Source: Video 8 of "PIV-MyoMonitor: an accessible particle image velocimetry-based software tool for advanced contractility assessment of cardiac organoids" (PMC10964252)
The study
The authors grow cardiac organoids from human induced pluripotent stem cells, film them, and measure their movement with their own software and with four other open-source programs.

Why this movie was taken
One organoid video was run through all the programs to compare their outputs. This is the output of MYOCYTER. Left: transmitted-light view of one untreated organoid, no fluorescent marker. Right: the program's motion trace, amplitude (arbitrary units) against time (s). The trace scrolls: the current moment is at 0, and earlier times lie to the left with positive numbers. The printed label reads C2N3 (the stem cell line), D+28 (probably day 28 of differentiation; the paper says about day 30), 11 fps. Playback speed may differ from the original recording. No scale bar.

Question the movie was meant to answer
What movement does the organoid make over time, and how does the plotted trace relate to what is seen in the image?

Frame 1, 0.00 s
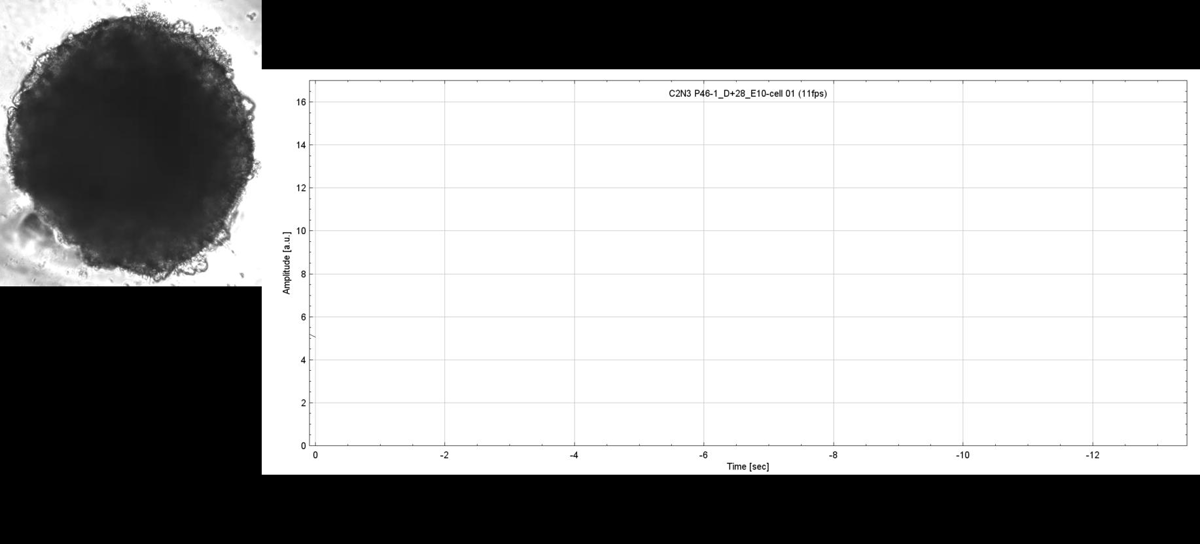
This organoid is a ball of human iPSC-derived heart tissue, probably about four weeks into differentiation. Organoids of this kind typically contain cardiomyocytes along with stromal and other cell types, though nothing here labels them. In cardiomyocytes generally, an action potential opens L-type calcium channels, and the entering calcium triggers further release from the sarcoplasmic reticulum. Calcium binding to troponin then lets myosin pull on actin, and the sarcomeres shorten until calcium is pumped away. Immature human cardiomyocytes often fire spontaneously, and gap junctions can spread each impulse so that the tissue beats as a unit. The movie asks whether this untreated organoid does so, and how MYOCYTER turns the motion into a trace.

For now the tissue is a compact, nearly round mass, too thick for light to pass, so its core hides any internal shortening. Its irregular rim, with small rounded bulges and thin-walled loops, offers the clearest edges for following displacement. One still cannot show whether the muscle is resting or contracted. The trace has only a speck near 5 a.u. at its start, with no baseline for comparison, and the negative seconds along the rest of the axis are empty. MYOCYTER's amplitude is the difference between each image and a reference image, usually one of the resting tissue [PMC6805901], so it reports neither force nor calcium.

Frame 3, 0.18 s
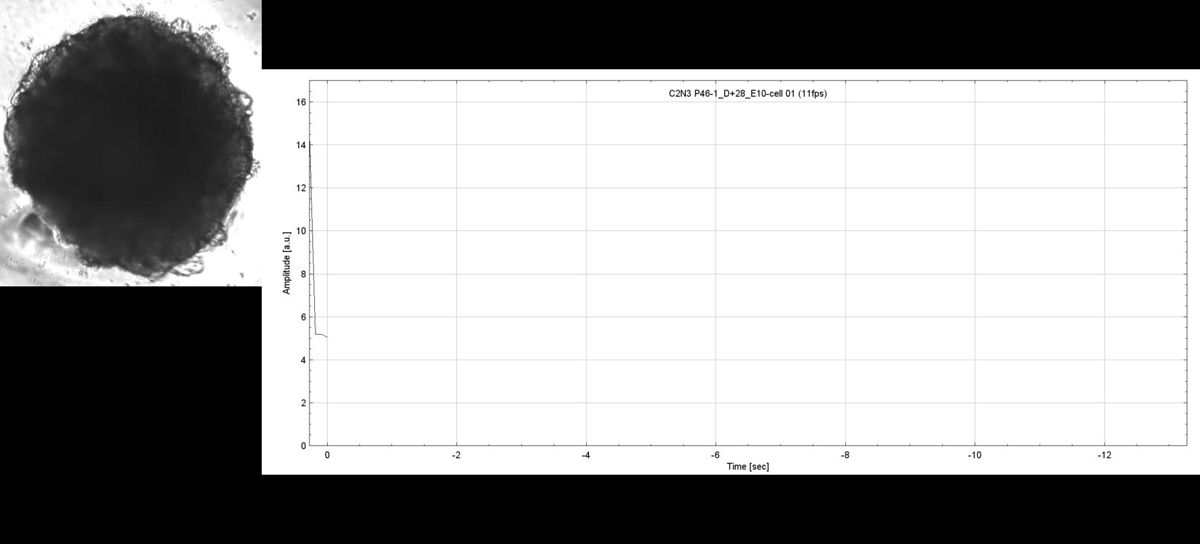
The organoid makes its first abrupt movement, probably the start of a spontaneous contraction. It is still for the first 0.09 s; then, within one frame, almost the whole mass slides sideways by about 0.7% of its diameter. The flank with the large rim bulge draws in, the opposite flank moves out, and the lower lobes slide farther than the rest. Debris beside the organoid stays almost put, which argues against a stage jolt. The outline area changes by less than 1%, so the beat appears mainly as a shift with uneven deformation, not as visible shrinkage. That would fit shortening muscle pulling unevenly on a loosely held ball with more passive tissue at its edge, although the opaque core hides where the force arises. Onset within about 90 ms would fit an impulse recruiting many coupled cardiomyocytes nearly together.

The trace agrees: it stays near 5 a.u. while the tissue is still, then jumps to about 14 as it moves. The newest value enters at the left edge, while 0 marks the recording's start and moves rightward, so this steep segment is a rise. One movement cannot establish a rhythm.

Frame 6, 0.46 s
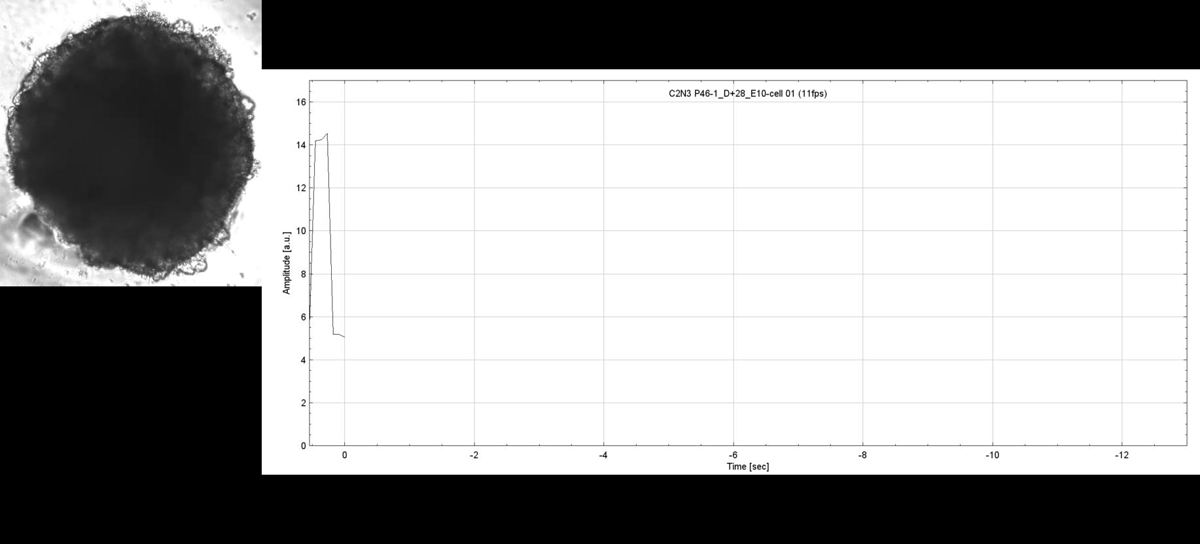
The organoid completes its first twitch in two movements and then recoils. After sliding sideways at 0.18 s, the mass reverses by 0.27 s: the flank bulge, which had first drawn in, swings out past its resting place, and most of the tissue shifts away from the lower lobes, about 0.8% of a diameter from rest. The lower lobes remain displaced sideways, so the tissue bends as well as moves. This second movement is as large as the first. It could come from regions shortening in sequence, or from the contracting ball rolling on its support. By 0.46 s about four fifths of the displacement has gone.

The trace stays near 14 a.u. through this reversal, then falls within one frame to about 5.5, just above its starting level. Two quite different contracted postures thus give the same amplitude, because the trace reports how far the image differs from a reference, not direction or speed. The unchanged tissue at 0.37 s is a repeated image, so a true hold is not shown.

Underneath, cardiomyocytes probably kept cross-bridges engaged while calcium was high, then relaxed as SERCA and sodium-calcium exchange removed it, with elastic tissue helping restore shape. At roughly 90 ms per frame, the true rise and relaxation speeds are unresolved.

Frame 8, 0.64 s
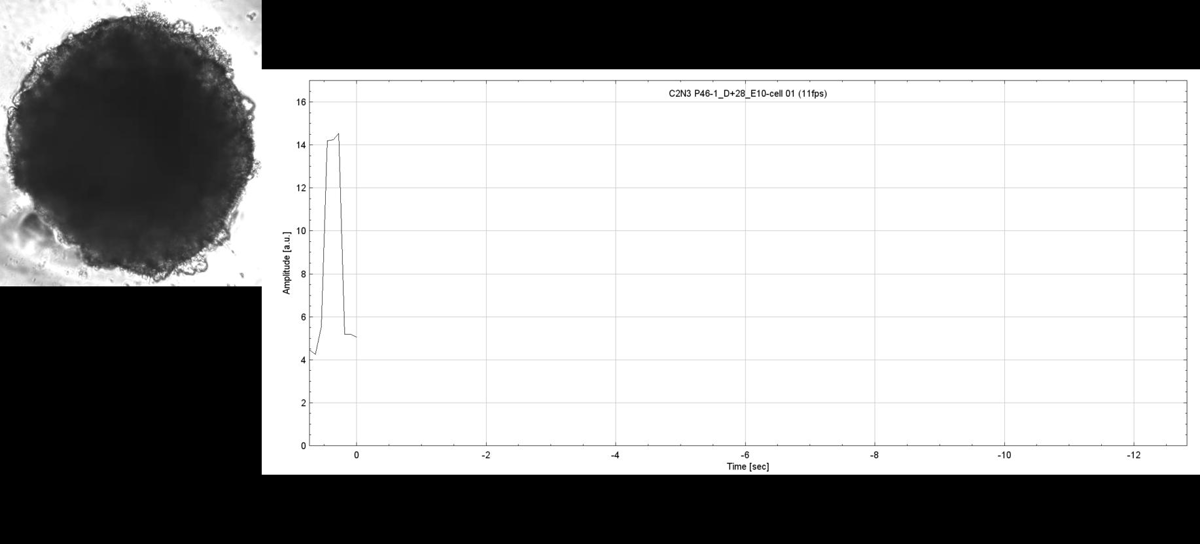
The organoid nearly finishes relaxing and enters a quiet phase between beats, if it beats again. Most of the recoil was already over by 0.46 s: the rim bulge and lower lobes now barely move, with less than a twentieth of the displacement left, while the trace makes a last small drop from about 5.5 to 4.3 a.u. by 0.55 s, then reads about 4.5. That slight upturn is too small to count as a new contraction.

In the muscle, calcium has probably fallen far enough for most cross-bridges to detach, letting elastic tissue return the organoid close to its starting shape. In spontaneously active cells, membrane currents would then slowly depolarise the cell toward the next impulse, but motion cannot show this.

The trace settles slightly below its initial 5 rather than at zero, so its floor probably includes image noise or a mismatch with the reference posture. The small undershoot may be residual tissue settling and does not by itself indicate deeper relaxation.

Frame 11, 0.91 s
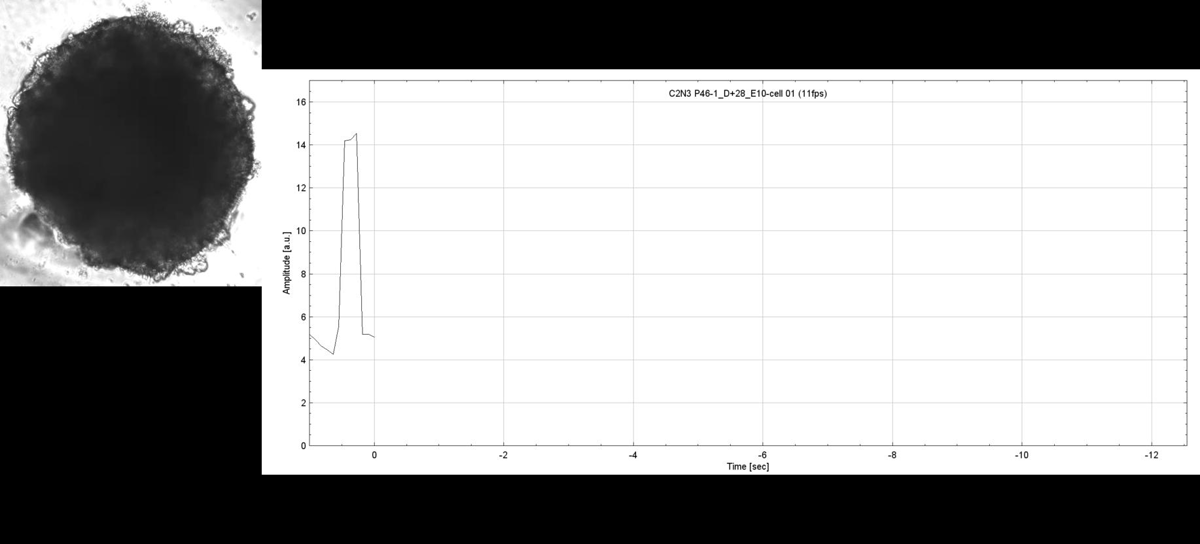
The organoid stays relaxed between beats, with no second contraction about 0.7 s after the first. Its rim bulges and lower lobes hold nearly the same positions, with the last trace of displacement fading to nothing. Meanwhile the trace climbs in small steps, from about 4.3 a.u. at 0.55 s to 5.2 at 0.91 s, back to its pre-beat level. The image is growing more like the starting posture over the same frames, so this rise accompanies the end of relaxation, not renewed contraction.

The likeliest cause is slow settling: after most cross-bridges detach, viscoelastic tissue and surrounding fluid would let the last small deformation fade over several tenths of a second. Weak residual muscle activity could also contribute; a drift in brightness is not seen. The dip below the starting level suggests that MYOCYTER's reference is not exactly the resting posture but closer to the not-quite-settled one, so a rising trace need not mean contraction. Pacemaker depolarisation may be under way, but it would produce no motion.

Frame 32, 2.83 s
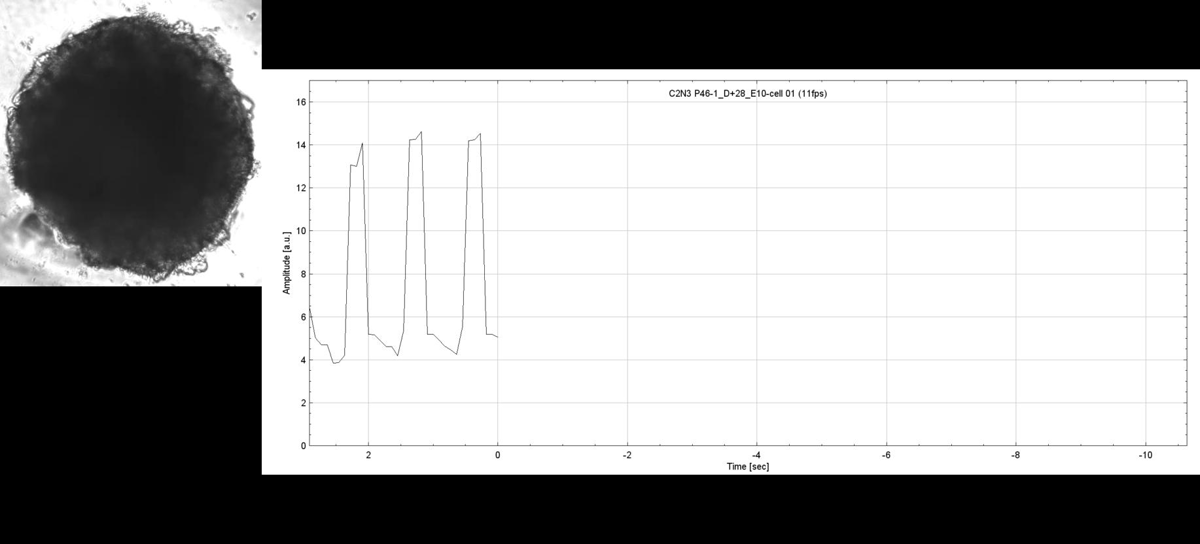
The organoid now shows a regular beat: two more contractions have followed the first, with onsets about 0.91 s apart, or roughly 66 per minute on the program's clock. Each time the mass repeats the same swing: sideways, with the flank bulge drawing in, then back and away from the lower lobes, with the bulge pushed out, before returning to nearly the same place. No stimulation is mentioned, so pacemaker-like cardiomyocytes probably fire spontaneously and gap junctions recruit the rest.

The second beat almost copies the first, but the third holds about 1 a.u. lower after its initial peak and drops directly to about 4, with a trough near 3.8. In its second contracted image the tissue is already somewhat closer to rest, as expected if the camera caught this beat slightly later in the same swing, so weaker contraction or faster relaxation is not established. The latest value, about 6.4 a.u., exceeds the earlier pre-beat level of 5.2, and the tissue has begun a small sideways shift in the usual starting direction, so a fourth beat is probably beginning.

The slow upward creep recurs between beats, which fits beat-linked settling.

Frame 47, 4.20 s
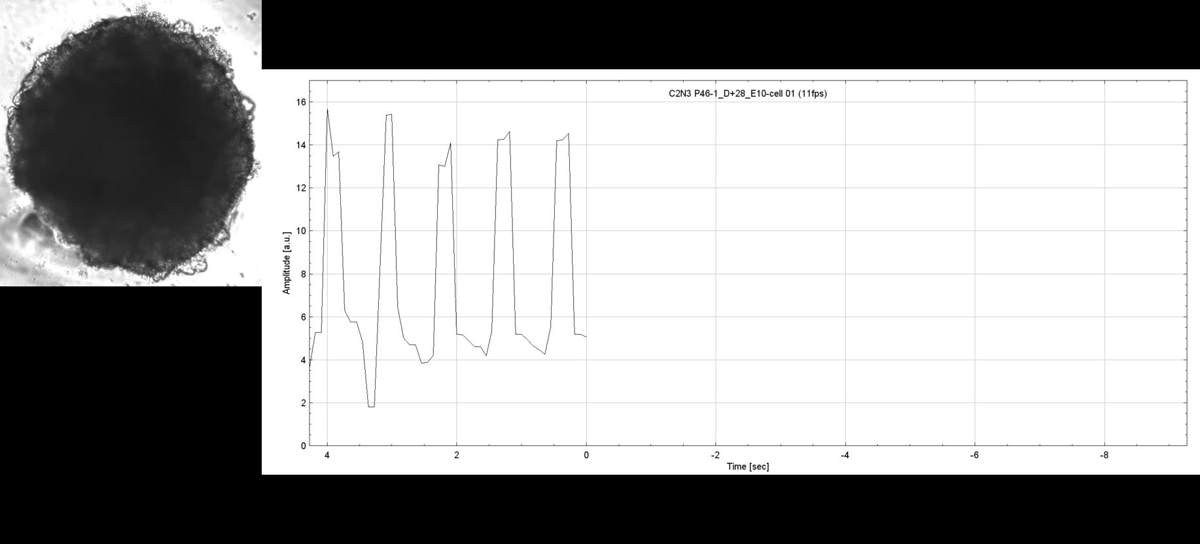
The organoid keeps beating as a unit, adding two more contractions. The 6.4 a.u. reading at 2.83 s was indeed the foot of the fourth beat, and a fifth begins about 0.91 s after that foot, or 0.82 s after the steep rise. The difference is one frame, so it does not establish a faster pacemaker. The rim returns to nearly the same relaxed outline, with no visible lasting change in tissue shape.

The trace varies more than the tissue: peaks reach about 15.7 a.u., while the fourth beat passes through about 9 to a trough near 1.8 before climbing to 6. The fourth beat is caught midway between the sideways and returning postures, and the fifth near the start and end of the swing, so both fit one repeated movement sampled at different moments. At 1.8 a.u. the tissue is no more relaxed than after other beats; it is just short of rest. The whole trace closely follows the difference from that image, so MYOCYTER's reference is probably this just-recoiled posture or one very like it. Neither stronger contraction nor deeper relaxation follows. The latest fall, to about 3.7, shows the fifth relaxation largely complete, probably as calcium clears and cross-bridges detach.

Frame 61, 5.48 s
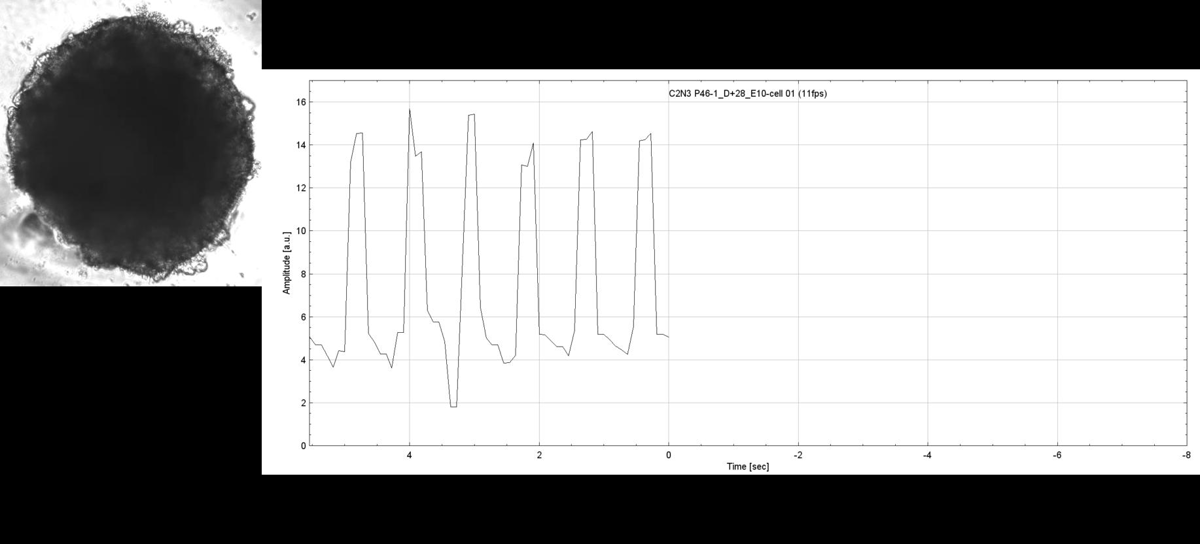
The organoid completes a sixth beat and is resting again, so its rhythm holds. This contraction begins about 0.91 s after the fifth, and the average over all five intervals is also close to 0.9 s. The slightly early fifth beat therefore did not develop into a faster rate, and a stable group of spontaneously firing cells is probably still driving the coupled tissue.

The trace rises in one step from about 5 to 14.6 a.u., eases to 13.2, then drops to 4.4. The easing is not simple relaxation: between those readings the tissue swings from its sideways posture to the second one, with the flank bulge pushed out, just as in the first beats. The muscle is probably still contracted there, and the change in amplitude reflects posture rather than a measured loss of force.

After a trough near 3.7, the trace creeps back to about 5.1 while the rim returns to the same relaxed outline. The fourth beat's dip to 1.8 has not recurred although the tissue passes through almost the same just-recoiled posture, so that dip is best read as an especially close match to the reference image, not deeper relaxation.

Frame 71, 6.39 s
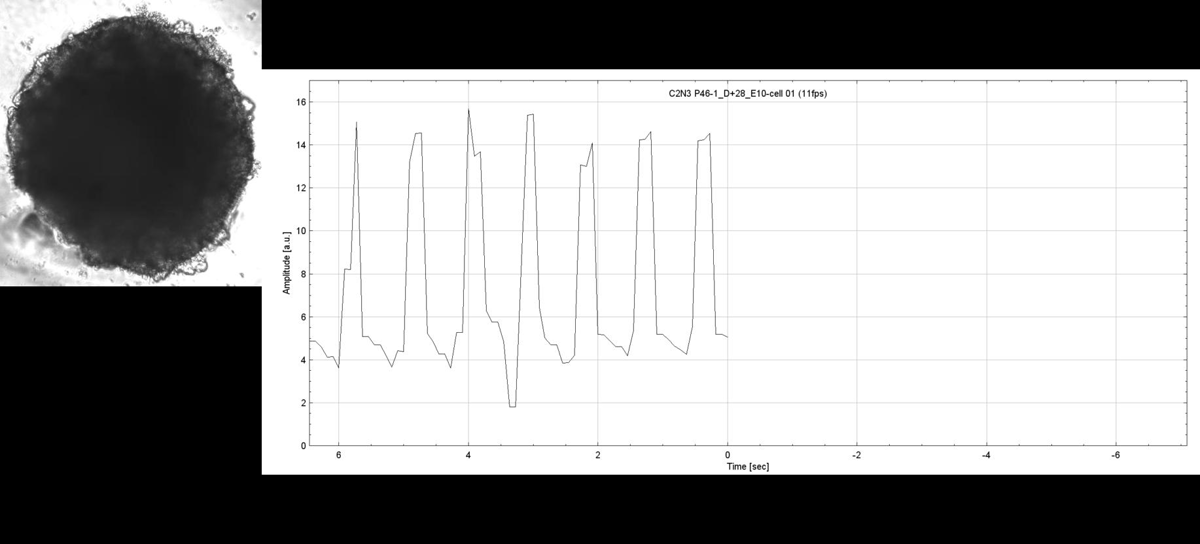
The organoid makes its seventh beat and relaxes, keeping its rhythm. The beat appears about 1.0 s after the sixth, one frame later than usual. The image just before it was a repeat of the previous one, and the average interval remains near 0.91 s, so this is timing scatter from the recording rather than evidence of slowing in the pacemaker-like cells.

The trace rises in one step from about 5 to 15 a.u., as abruptly as before, but the next two readings are both near 8.2 before it falls to 3.6. Those two readings come from one repeated image of the tissue partly relaxed, so the shelf is not a pause. The fourth beat was caught in the same half-relaxed posture when it passed through about 9 a.u., and both beats also showed the same peak posture. The seventh beat therefore looks like the fourth sampled at nearly the same moments, and neither faster calcium removal nor desynchronised cells is shown.

Afterward, the rim returns to its familiar relaxed outline while the trace creeps back to about 4.9, consistent with the same slow, beat-linked settling.

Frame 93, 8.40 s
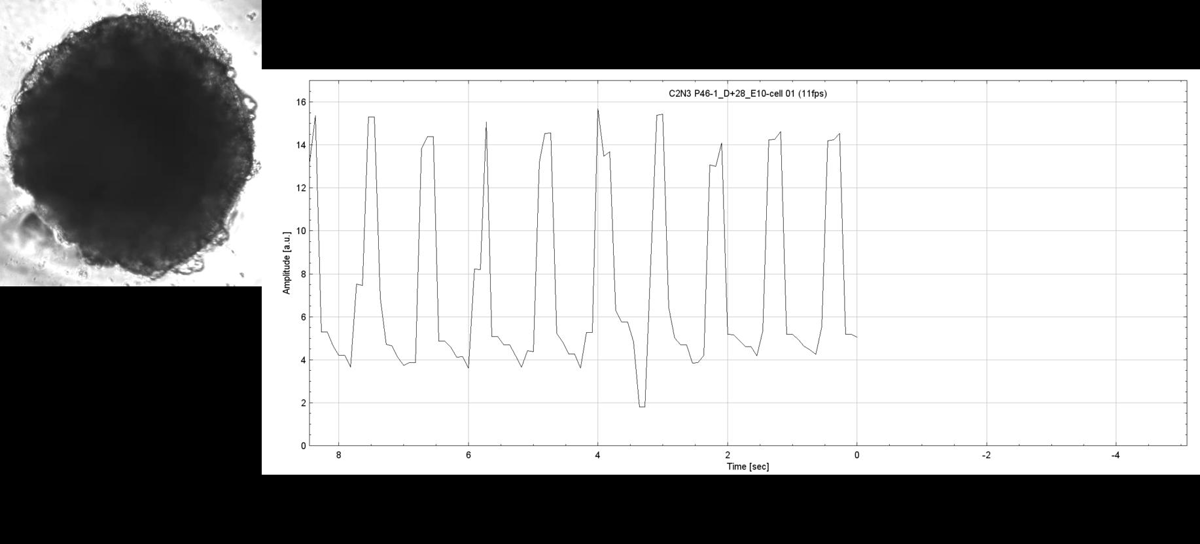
The organoid adds two complete beats and is contracted in a tenth, so whatever paces it remains steady. The eighth contraction comes about 0.8 s after the late seventh, then intervals return to about 0.9 s. This catch-up supports my reading of timing scatter rather than slowing. The average still corresponds to roughly 66 beats per minute on the program's clock, as expected if spontaneously active cells drive coupled muscle.

The ninth beat passes through 6.9 a.u. as the tissue begins its sideways shift, reaches 15.3, then reads 7.5 twice during relaxation. Its postures match those of the fourth and seventh beats, and the paired 7.5 readings come from essentially the same image, as do most paired readings along the trace. The shelf is therefore a repeated image of a brief half-relaxed posture, and a pause or uneven relaxation among regions is not shown.

In the tenth beat the tissue has swung from its sideways posture to the second one, with the flank bulge out and the lower lobes still displaced, while the trace has eased from 15.3 to 13.2, probably with many cross-bridges still engaged. Peaks and troughs show no sustained weakening across these beats.

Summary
This organoid behaves as coupled, spontaneously active heart muscle. It started ten contractions, beginning near 0.18 s and then about every 0.9 s, roughly 66 per minute on the program's clock. In each beat the mass makes the same small swing: it slides sideways with the flank bulge drawn in, reverses and shifts away from the lower lobes with the bulge pushed out, then recoils. The displacement is under 1% of the diameter for the whole mass, somewhat more at parts of the rim, and the outline shows no clear shrinkage. No stimulation is mentioned, so pacemaker-like cardiomyocytes probably start each impulse and gap junctions spread it. Calcium entry and release would then drive sarcomere shortening, while calcium removal and tissue elasticity restore the shape. None of these steps is visible here.

Single intervals varied by about one frame, without a trend. Between a quarter and a third of the frames repeat the one before, so fewer than nine new images arrive per second. That accounts for the shelves after the seventh and ninth peaks, and the differences in peak shape fit one swing sampled at different moments. The rim kept returning to nearly the same relaxed outline, and at 8.40 s the tenth contraction was under way.

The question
The movie answers most of this. The tissue makes brief, rhythmic, uneven swings, and each coincides with a trace peak of about 14 to 15.7 a.u.; quiet periods mostly read 4 to 5. MYOCYTER defines amplitude as difference from a reference image [PMC6805901], and the movie fits this: the first beat reverses direction at 0.18 to 0.27 s while the trace stays near 14, and the trace follows difference from a reference far better than frame-to-frame change. The best-matching reference is the just-recoiled posture near 3.2 to 3.3 s, not full rest. This explains the nonzero floor, the 1.8 a.u. trough and the rise between beats. The trace gives beat timing well, but neither force, calcium nor direction of movement. Rise, hold and relaxation times remain unresolved.

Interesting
First, contraction has two movements, sideways and then back and across. When the beats are compared, their postures fall along one loop, so the swing is stereotyped. Confidence is high for the swing, low for its cause: regions could shorten in sequence, or the contracting ball could roll or tilt on its support. Fast imaging with regional displacement maps, a side view and a calcium or voltage dye would test it.

Second, after most beats the trace dips to about 3.6 to 4.3 a.u., then creeps back to about 5 while the tissue itself comes closer to rest. The tissue is therefore still settling, away from a partly relaxed reference. Confidence is high for the reference effect, moderate for viscoelastic settling as its source. Recomputing with a fully rested reference should turn the creep into a decline; altering stiffness or adding a myosin inhibitor during paced beats would test the source.

Third, the average rhythm stays stable despite one-frame scatter, which fits a dominant pacemaker region. Confidence is high for rhythm, low for its source. Longer, faster recordings, optical mapping and ivabradine to block HCN channels could test this; pacemaker-like human iPSC cardiomyocytes do express mainly HCN4 and HCN1 [PMC8245366].

